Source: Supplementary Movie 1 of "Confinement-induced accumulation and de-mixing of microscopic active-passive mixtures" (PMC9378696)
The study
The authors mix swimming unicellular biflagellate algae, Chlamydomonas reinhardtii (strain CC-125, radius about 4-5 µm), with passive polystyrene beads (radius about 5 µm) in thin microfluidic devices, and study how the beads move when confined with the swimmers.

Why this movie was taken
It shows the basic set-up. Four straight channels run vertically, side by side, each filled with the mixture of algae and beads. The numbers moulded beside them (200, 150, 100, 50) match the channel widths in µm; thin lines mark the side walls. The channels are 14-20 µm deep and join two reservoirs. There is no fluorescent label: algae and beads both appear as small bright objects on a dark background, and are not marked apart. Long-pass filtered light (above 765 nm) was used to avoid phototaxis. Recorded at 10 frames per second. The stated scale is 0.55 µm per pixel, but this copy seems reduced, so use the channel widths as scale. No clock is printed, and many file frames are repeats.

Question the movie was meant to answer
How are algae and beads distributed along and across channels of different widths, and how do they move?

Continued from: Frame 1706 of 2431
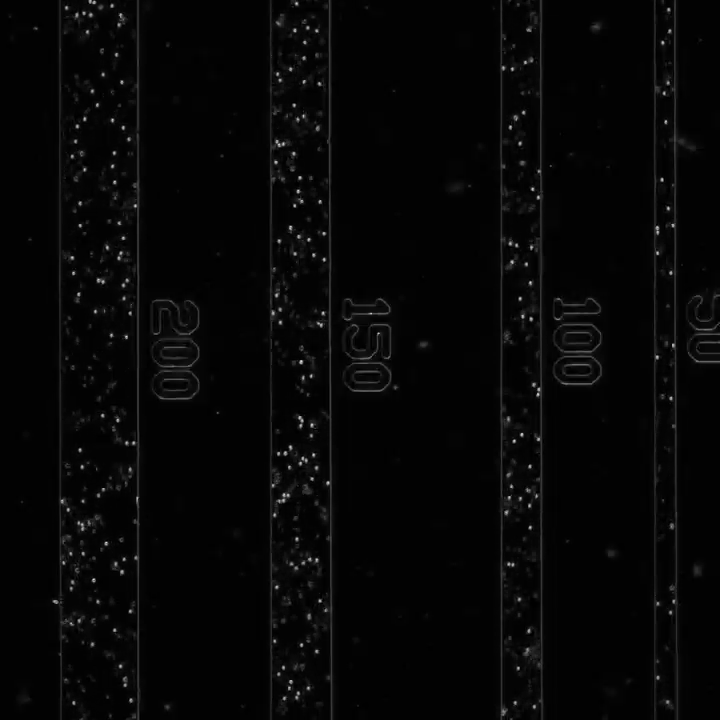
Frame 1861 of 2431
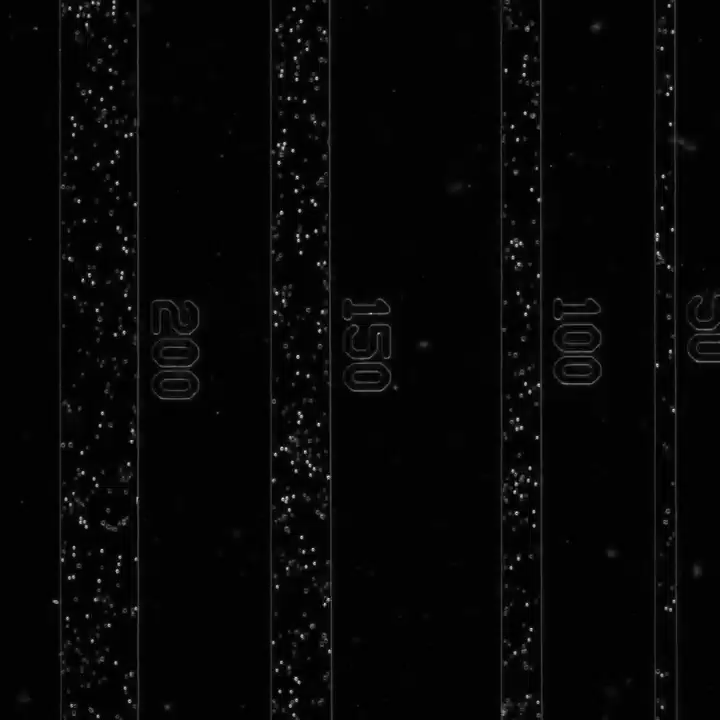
The algae keep jostling beads within patches they have not dispersed. Below the 150 µm crowd, the short row of beads became clearer again as a slanting file, turned toward the channel axis, and has loosened only now. Such persistence probably means few strong pushes there, or weak attraction. The crowd above reshuffled in place, while in the lower 200 µm channel the small compact group lost neighbours but kept a close core.

The faint feature beside the wall of the 200 µm channel, somewhat below the number, shows a fixed crescent-shaped outline about 30-40 µm across, several times the size of an alga. It is therefore more likely debris or a flaw of the device that swimmers and beads visit than a single trapped cell. Swimmers lie throughout the bead-free gap beside the number at about their usual density, so they are spread more evenly than the beads. Their crisp rings reflect a sharper frame, not a change in the cells.

In the 50 µm channel, the loosely held wall bead has returned by nearly two diameters, and the beads there show a net shift the other way from the 4-8 µm drift toward the upper reservoir in the three wider channels.

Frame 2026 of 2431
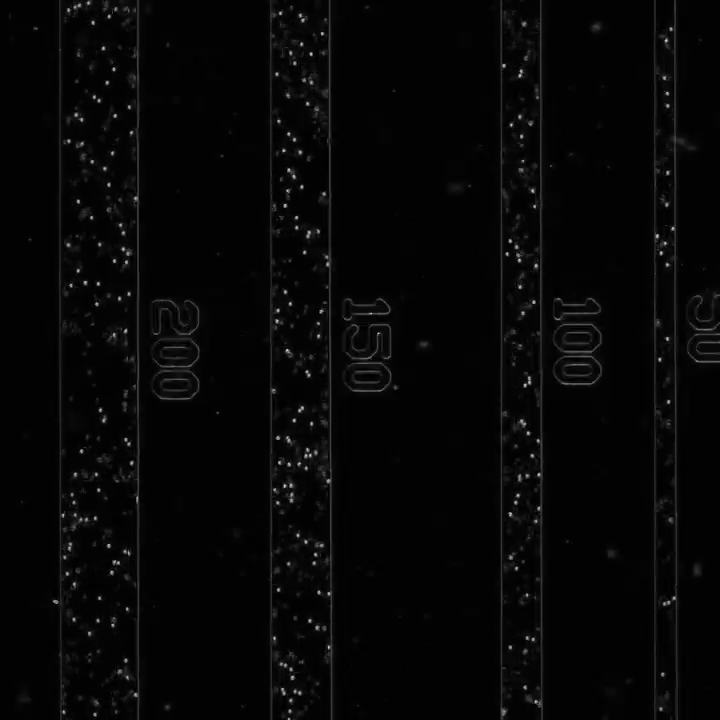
The algae keep rearranging the beads with no preference for moves across the channel. Apart from the shared drift, bead steps along and across the three wider channels are nearly equal, and in the 50 µm channel those along it are slightly the longer, since the walls cut short movement across. Its long-lived group, which lay partly along one wall, has spread across the width. One bead that came from well below has now joined this group, and three beads near the lower end have moved up by about one to two diameters.

In the 150 µm channel the row below the crowd has become a small, irregular cluster that stays close to its old place, while the crowd reshuffles above it. This favours ordinary shuffling over any lasting alignment.

The crescent by the wall of the 200 µm channel is distinct for much of the interval, then blurred as swimmers and image smear cover it; its outline does not turn or move, as a circling cell would. The gap beside the number still holds no beads; swimmers are smeared here, so their numbers cannot be judged. Beads in the 200, 150 and 50 µm channels drift about 6-11 µm toward the upper reservoir.

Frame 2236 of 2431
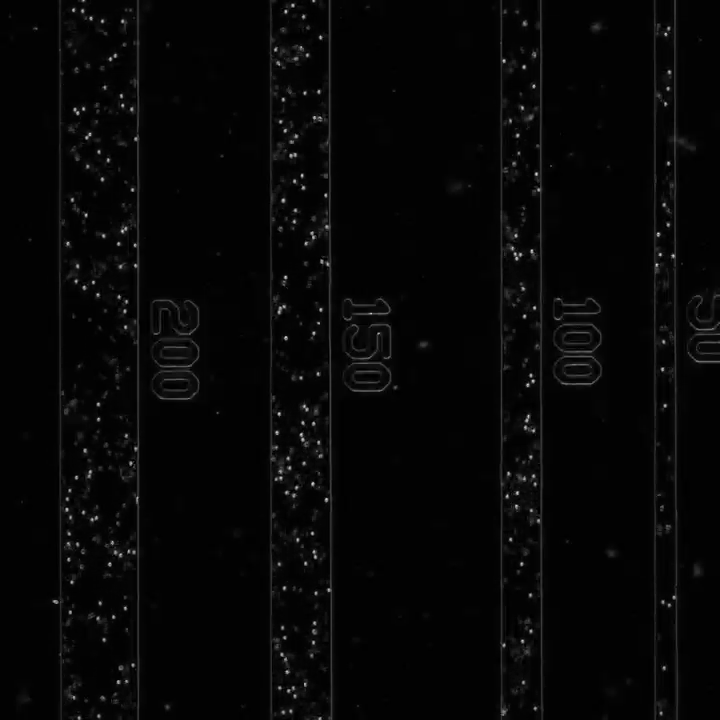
The algae are still reshuffling beads, but the patches have lasted almost the whole recording. In the 150 µm channel, the stretch above the crowd was crossed by short-lived files of dim swimmers, one curving across it late on. They have now mostly left, so the crowd seems to have a sharper upper edge, but the number of beads in the stretch has hardly changed. The sharpening is thus a departure of swimmers, not of beads. A knot of dim bodies higher up may be another passing gathering of algae.

In the 200 µm channel, the gap beside the number held many small rings partway through while no bead entered, again showing that swimmers cross it more readily than beads fill it. The crescent at the wall below is again clear in exactly the same place and shape, as expected of a fixed feature that passing cells partly hide.

The 50 µm group and three beads near its lower end keep their places, one of these pressed against a wall. Beads in the wider channels drift 6-7 µm toward the upper reservoir. Swimmers remain denser near the side walls, but beads do not.

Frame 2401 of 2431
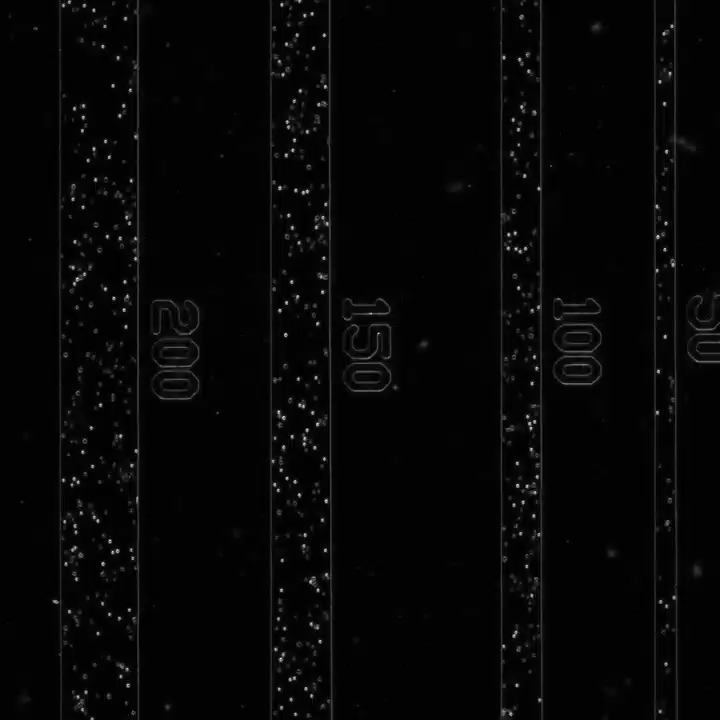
The algae leave the beads unevenly spread to the end, and the sharpest boundary was set by swimmers. In the 150 µm channel, small rings have returned to the stretch above the crowd, softening its upper edge, while the beads in that stretch are nearly the same in number and place. The crowd itself is looser and its densest part now lies nearer the upper reservoir, because its beads drifted about 9 µm that way and rare algal pushes spread them.

In the 200 µm channel, the gap beside the number now holds an unusually large number of swimmers, about half as many again as is typical, but still no beads. This again shows that swimmers spread more freely. The crescent at the wall is partly hidden now; it has kept one place and shape, so debris or a device flaw fits better than a tethered alga.

The 50 µm group has extended slightly along its channel, while three beads near the lower end barely move and may be held there. Beads in this channel take markedly smaller steps than in the wider ones. No bead layer forms at the walls, whereas swimmers are still denser beside them.

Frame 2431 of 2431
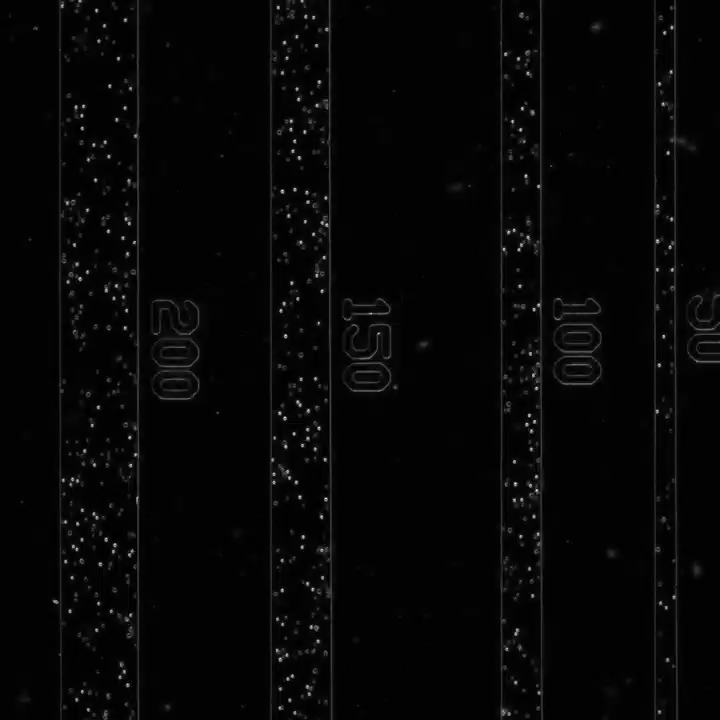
The two populations separate by mobility over this short final interval: the dim rings, the swimmers, redistribute while most beads only jitter. In the 200 µm channel, about a third of the rings have left the bead-free gap beside the lower half of the number, yet the bead groups above and below it keep their places. Self-propelled cells can empty such a stretch quickly, whereas most beads must wait for a rare push. The swimmers' crowding there in the last note was therefore another passing fluctuation.

In the 100 µm channel, swimmers gathered around a small bead group above the number, briefly making a bright knot, and then left the beads loosened, a short encounter of the two populations. The 150 µm crowd reshuffles in place. The crescent in the 200 µm channel is distinct again with its usual outline, as a fixed feature would be.

The 50 µm group changes little, and the beads near the lower end of that channel stay almost where they were. Any shared drift over so few frames is too small to detect. Swimmers are still denser near the side walls of the wider channels.

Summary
The algae act as motors that stir a suspension of beads unable to move themselves. Chlamydomonas is known to swim at about 100 µm/s with a flagellar breaststroke; here the dim, ring-like swimmers travel roughly 30 µm in five file frames, against about 2 µm for the compact beads. Times are given as file frames, because elapsed time is uncertain.

At frame 1 the mixture fills all four channels patchily, with a stretch of the 200 µm channel about 200 µm long holding swimmers but no beads. Two motions then run together. Locally, beads jitter and are sometimes pushed more than a diameter at once; around frames 1611 to 1626 a swimmer carries one bead about 20 µm and leaves it. The 150 µm crowd forms a row across the channel (about frame 1041), a file along it (about 1250), then opens out. Slowly and steadily, all beads also drift toward the upper reservoir, by about 90-100 µm over the recording in the three wider channels, while stuck bodies stay fixed. The bead-free gap moves the same way, by about 70 µm, and stays empty of beads to frame 2431. A weak flow or slight tilt is the likely cause.

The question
Along the channels, beads stay uneven: patches are carried and reshuffled but not mixed away, and the 100 µm crowd keeps its beads. Swimmers cross the bead-free gap freely. Across the channels, swimmers are about 1.3-1.7 times denser 6-16 µm from the side walls than mid-channel in the wider channels, and more weakly so in the 50 µm one. Beads form no wall layer; averaged over the recording they are somewhat scarce 10-15 µm from the walls in the three wider channels. Apart from drift, bead motion is nearly equal along and across the channels. It is alike in the three wider channels, but steps in the 50 µm channel are about a fifth to a third smaller in nearly every interval. Swimmers are also sparser there, and some beads rest against its walls. With one 50 µm channel and about twenty beads, the cause is open.

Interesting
First, bead motion is dominated by rare large steps: the top twentieth supplies over two-fifths of the squared five-frame displacement, and swimmers are close by nearly three times as often as in ordinary steps. This fits entrainment, known for smaller beads (PMC4992151). I have good confidence in the statistics, moderate in the mechanism. High-speed imaging of flagella and beads would test it.

Second, swimmers favour the walls, as in small arenas (PMC9683786), while beads do not. If wall-following cells push beads inward, swimming would slowly separate the two. Density profiles at several algal concentrations, with flagella-less cells as control, would test this.

Third, most bead groups change members, yet one pair above the 150 µm crowd is in contact for most of frames 341 to 2411. Close contacts are also modestly more common than expected in the 150 and 100 µm channels, so weak attraction or occasional sticking is plausible. Different bead coatings would test it. The crescent beside the wall of the 200 µm channel is a fixed outline 30-40 µm across, so probably debris or a device flaw, not a tethered alga.

